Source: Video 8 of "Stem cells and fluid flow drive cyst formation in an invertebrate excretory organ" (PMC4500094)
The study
The authors use the freshwater flatworm Schmidtea mediterranea to compare its excretory tubules (protonephridia) with the vertebrate kidney. They knock down planarian counterparts of human kidney and cilia disease genes by feeding double-stranded RNA (RNAi), then examine the tubules, cell proliferation and cilia.

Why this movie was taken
It shows a live LRRC50(RNAi) worm; LRRC50 is the planarian homologue of a gene linked to a human cilia disease, primary ciliary dyskinesia. Companion movies show a control and a DNAHβ-1(RNAi) worm. The view is the cilia along the lateral body edge of the head region. Worms were held on a glass-bottom dish with a microfluidic device and imaged by transmitted-light DIC with a 63× objective; there is no fluorescent marker, so grey levels are optical contrast only. Single panel. The methods give capture at 250 frames per second (3.97 ms exposure); whether the file keeps every frame is not stated. No clock or scale bar is visible in the first and last frames.

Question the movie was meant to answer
How do the cilia along the head edge move, if at all, in a worm with LRRC50 knocked down?

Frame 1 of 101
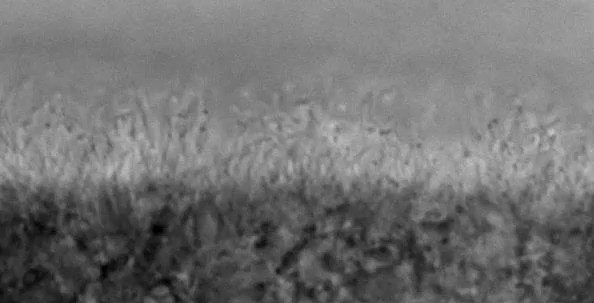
The head margin of this planarian is covered by multiciliated epidermal cells, whose motile cilia move water and mucus over the surface; the ventral cilia drive gliding. In a motile cilium, dynein arms on the outer microtubule doublets use ATP to slide neighbouring doublets, and the anchored axoneme turns that sliding into bending. Neighbouring cilia normally beat slightly out of phase, as metachronal waves.

LRRC50 (DNAAF1 in humans) is not itself a motor. In algae and in patients, it helps assemble dynein arms in the cytoplasm before they are delivered to the axoneme. Knockdown should therefore spare cilium construction, which depends on intraflagellar transport, but leave axonemes short of motors. The movie tests whether such cilia still beat.

Here the epidermis still carries a dense ciliary fringe, so the knockdown has not stripped the margin of cilia. Many shafts stand roughly upright near their bases, while the distal parts point in mixed directions and some appear as dots, probably tips or segments seen end-on. I see no clear shared tilt or wave crest, which would fit poorly coordinated or stalled cilia, but overlapping cilia at different beat phases could look similar. One frame cannot show whether they move; that depends on whether individual shafts change position in the coming milliseconds.

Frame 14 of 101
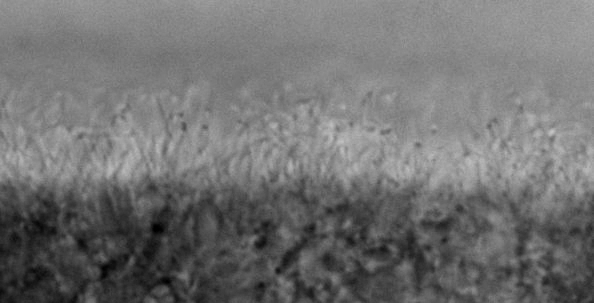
Most cilia on this stretch of head margin are not beating, but a minority still move. Along the middle and the far side of the fringe, nearly all dark tips and bent distal segments hold their places through the interval, so those mixed orientations mostly belong to stalled cilia rather than to cilia caught at different beat phases. In the cluster that moves most, several shafts change tilt over successive frames and their tips shift, and toward the near end some tips drift and fade more weakly. The epidermis beneath stays put, so body drift cannot explain this. No travelling wave crest forms.

If every frame was kept, this spans about 52 ms. The fringe of the companion control worm repeats its beat every nine to ten frames, near 26 Hz at the stated capture rate, so a healthy fringe should have completed more than one stroke. Probably too few dynein arms reach these axonemes to drive a full bend. The moving shafts may retain some motors after incomplete knockdown, or be pushed passively by water or by neighbours; the frames do not separate these.

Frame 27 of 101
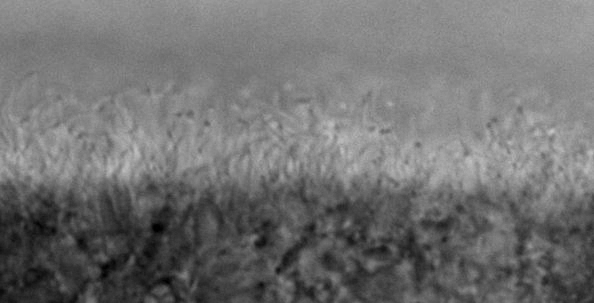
The split between stalled and moving cilia persists, with the strongest motion still in one patch of the fringe and weaker tip movements beside it toward the near end. In the patch, a long shaft straightens slightly and then can no longer be followed, having bent or left the focal plane. Over the following frames its neighbours arch and their distal parts lean over. Their bases barely shift, so most of the visible displacement is distal, and I cannot follow any single cilium through a power and recovery stroke.

Across the middle and far side, most dark tips keep their places. About 27 frames have now passed, between two and three beats of the control worm if both were captured at the same rate, so a pause between strokes is an unlikely explanation for their stillness.

Such local motion argues against uniform water flow, but neighbours could still push one another. Probably some epidermal cells keep enough dynein arms for weak bending, either through uneven knockdown or because their cilia were assembled before LRRC50 ran low.

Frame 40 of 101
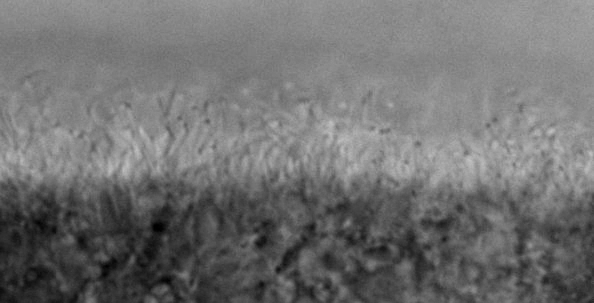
Some cilia in the active patch now appear to bend repeatedly, so part of this epidermis probably keeps working dynein motors. Long shafts there rise from their leaning posture and stand nearly straight, sink or leave focus a few frames later, then stand up again by the current frame, some now splayed in a V. The two upright phases are about nine frames apart, some 36 ms if every frame was kept, which matches the nine to ten frames of one beat in the control worm. Overlap prevents me from proving that the same shafts returned, and two phases do not establish a rhythm.

This repetition favours self-driven bending over a single passive push, though active neighbours could still drag motorless cilia. Toward the near end, short distal segments also come and go. An arched segment above them becomes clearer, but its faint outline has held this place since the first frames, so it is probably a stalled, bent cilium coming into focus rather than one bending now.

Neighbouring shafts still point in conflicting directions, and most tips across the middle and far side hold still. Such scattered beating would probably move little water.

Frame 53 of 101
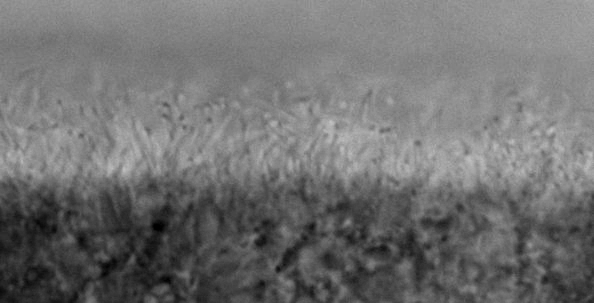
The bending in the active patch is irregular: it stalls partway instead of keeping a steady beat. The long shafts that stood in a V soon curve, one into a shallow S with its base held, then shorten from view within about seven frames, leaving a cluster of dark spots that are probably tips or segments tilted along the line of sight. Those spots barely move over the last several frames. The nine-frame repeat I noted earlier would predict another upright phase around frame 49, and none appears, so the brief match to the control rhythm is not sustained.

Shafts just beside them still shift, leaning the opposite way. The arched segment near the end of the fringe sharpens and then fades without changing its place or its curve, so focus, not bending, is the likelier cause. The S-shaped curve fits active bending by remaining dyneins, though drag on a pushed cilium could also produce it. Perhaps too few motors remain to complete or restart each stroke reliably. Most middle and far-side tips stay put.

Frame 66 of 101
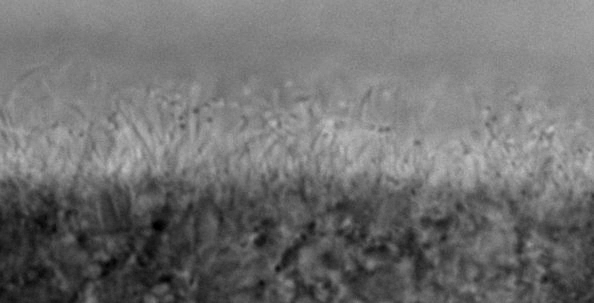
The active patch restarts after its stall, so its cilia had paused rather than lost the ability to move. Its long shafts first hold much the same lean, with only small tip shifts. Around frames 62 to 64 several extend into view as a fan, one tip standing nearly upright. By the current frame that tip is gone and long shafts lean together to one side. Two of the neighbouring dark spots fade by about frame 60, and the others, nearly still until the fan opens, then rearrange. The last clear upright phase was near frame 40, so the gap is roughly 24 frames, about 95 ms if every frame was kept, against nine before.

Such uneven timing fits axonemes with too few dyneins to start each bend reliably, though cilia leaving the focal plane could hide strokes. Toward the near end, a tip that had been drifting slowly gives way around frames 63 to 66 to a slanted segment displaced toward the patch, so cilia bend there too, while the arched segment above keeps its place. A few far-side tips also shift, so that region is not wholly stalled, but the paired tips and the slender shaft near mid-fringe barely move. No wave links these sites.

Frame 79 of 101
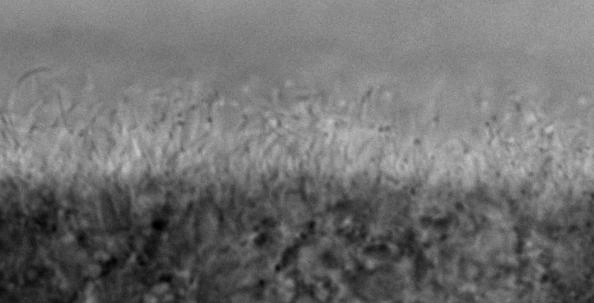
The active patch drops out of its lean quickly, so its cilia are not simply slow. Its long shafts hold together through frame 68, becoming slightly steeper, but can no longer be followed by frame 70, within about 8 ms if every frame was kept. A neighbouring shaft leaning the opposite way shows up as they go, then fades too. Only a brief curved segment appears near frame 75, and the full fan does not return. Fast movements separated by uneven pauses suggest that some axonemes keep enough dynein to bend briskly but not to sustain a rhythm, although tilting out of focus could exaggerate the speed.

Beside them, the dark spots give way to short, upright segments that keep changing, supporting my reading of them as tilted cilia. The arched distal segment at the near end sharpens but largely keeps its curve, so it is probably held bent or carried into focus. The mid-fringe paired tips and slender shaft remain still.

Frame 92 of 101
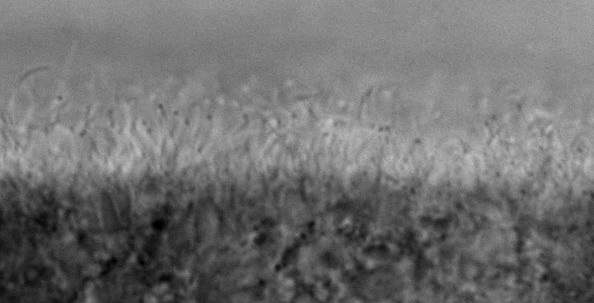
Part of the active patch lifts again after its lull, so some axonemes there probably still start bends. A long shaft extends into view by frame 81, leaning toward the near end of the fringe. Its distal part fades by frame 85, while the lower lengths of it and its neighbours stay visible, leaning and curving only slightly. That is some 17 frames after the last fan, again unlike the earlier gaps, though I cannot show these are the same cilia.

Toward the near end, a dark tip rises over about ten frames, by more than a quarter of the fringe's height, quickly at first and then more slowly. This could be weak bending, elastic recoil or drag from neighbours. Other tips there change position too.

The arched distal segment keeps its curve for the whole interval, longer than one beat of the control worm, and it has held that place, with varying clarity, since the movie began. If it is a cilium, it is one held bent: perhaps it has an intrinsic curve, or stalled links resist straightening. The mid-fringe paired tips and slender shaft remain still, and no wave forms.

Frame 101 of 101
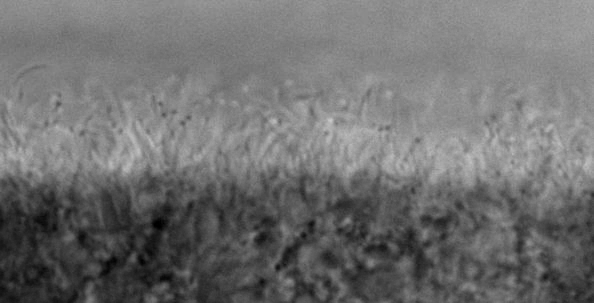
The active patch ends the movie with a slow partial lift, not a full stroke. Its long shafts keep leaning toward the near end of the fringe, but become straighter and more nearly parallel by about frame 98, and faint distal lengths extend beyond them by frames 99 to 101. Their bases hold. Weak dynein-driven bending could do this, as could elastic straightening or a tilt into focus. Neighbouring dark tips on both sides also rearrange, while the arched segment keeps its curve and the mid-fringe paired tips and slender shaft stay still.

If every frame was kept, the movie covers about 400 ms. The control worm's fringe beats about ten times in the same number of frames, with slanting wave fronts travelling along the margin. Here much of the fringe never completes one stroke, the moving cilia share no rhythm, and no metachronal wave forms. Cilia that are present but mostly stalled, with scattered irregular bending, fit a dynein-arm assembly defect with some residual motor function. This view cannot show the missing arms themselves.

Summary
Multiciliated cells of the planarian head epidermis normally beat their cilia using axonemal dynein arms, slightly out of phase so that metachronal waves form. LRRC50 homologues elsewhere help assemble those arms in the cytoplasm (PMC5886296), so knockdown should leave cilia built but short of motors. Here a dense fringe persists throughout, while many mid-fringe and far-side cilia hold their places. One patch moves irregularly, with times assuming every frame was kept (4 ms each). Its long shafts bend in the first 100 ms, stand upright twice near 120–156 ms, then curve and stall until about 205 ms. They fan out again near 245–255 ms, disappear from view within about 8 ms near 270 ms, partly lift near 320 ms, and slowly straighten toward 400 ms. Cilia toward the near end also shift throughout, more weakly, beneath one arched segment that keeps its place and curve from the first frames to the last. Residual dynein probably drives some of this motion, although neighbours could drag motorless cilia and focus changes could hide strokes.

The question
The cilia move, but weakly, unevenly and without visible coordination. Mid-fringe tips and a slender shaft remain almost unchanged through frames 27, 53, 79 and 101, which shows stalling over many expected beats. The active patch changes posture in frames 31–40, 40–47, 62–70, 79–85 and 92–101, with unequal pauses between upright phases. The control worm beats along its whole fringe every nine to ten frames, near 26 Hz at the stated capture rate, with waves travelling along the margin; no part of the LRRC50(RNAi) fringe shows that rhythm, and no metachronal wave forms. The movie answers clearly that this fringe is mostly stalled with scattered motion. It answers only partly how individual cilia move: overlap and focus prevent following a full stroke or measuring a frequency. One worm per condition links the defect to LRRC50 loss only tentatively, and missing dynein arms cannot be seen here.

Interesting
1. Moving and stalled cilia lie close together: the patch and the near end move, while the rest of the fringe in view mostly holds still. Cells may differ in knockdown, or in when their cilia were assembled. I am fairly confident of the patchiness, but not of its cause. Imaging at successive days of RNAi, with LRRC50 transcript and dynein-arm staining cell by cell, would test this.

2. The active patch combines fast movements with long pauses. Two upright phases fall nine frames apart, close to one control beat, yet the later gaps are about 24 and 17 frames. Sparse dyneins might bend an axoneme yet fail to restart each stroke reliably. Confidence is moderate for the irregularity and low for the mechanism. Tracking sparsely labelled cilia in three dimensions at a verified frame rate would exclude focus effects, and electron tomography could count their arms.

3. An arched distal segment at the near end keeps its place and curve for essentially the whole 400 ms, about ten control beats, changing mainly in clarity. It could reflect intrinsic curvature, stalled crosslinks or adhesion to mucus, and its base is not clearly traceable. The persistence is clear; the cause is a guess. Changing ATP in permeabilised cilia would test crosslinks, gentle flow would test stiffness and recoil, and mucus removal would test adhesion.

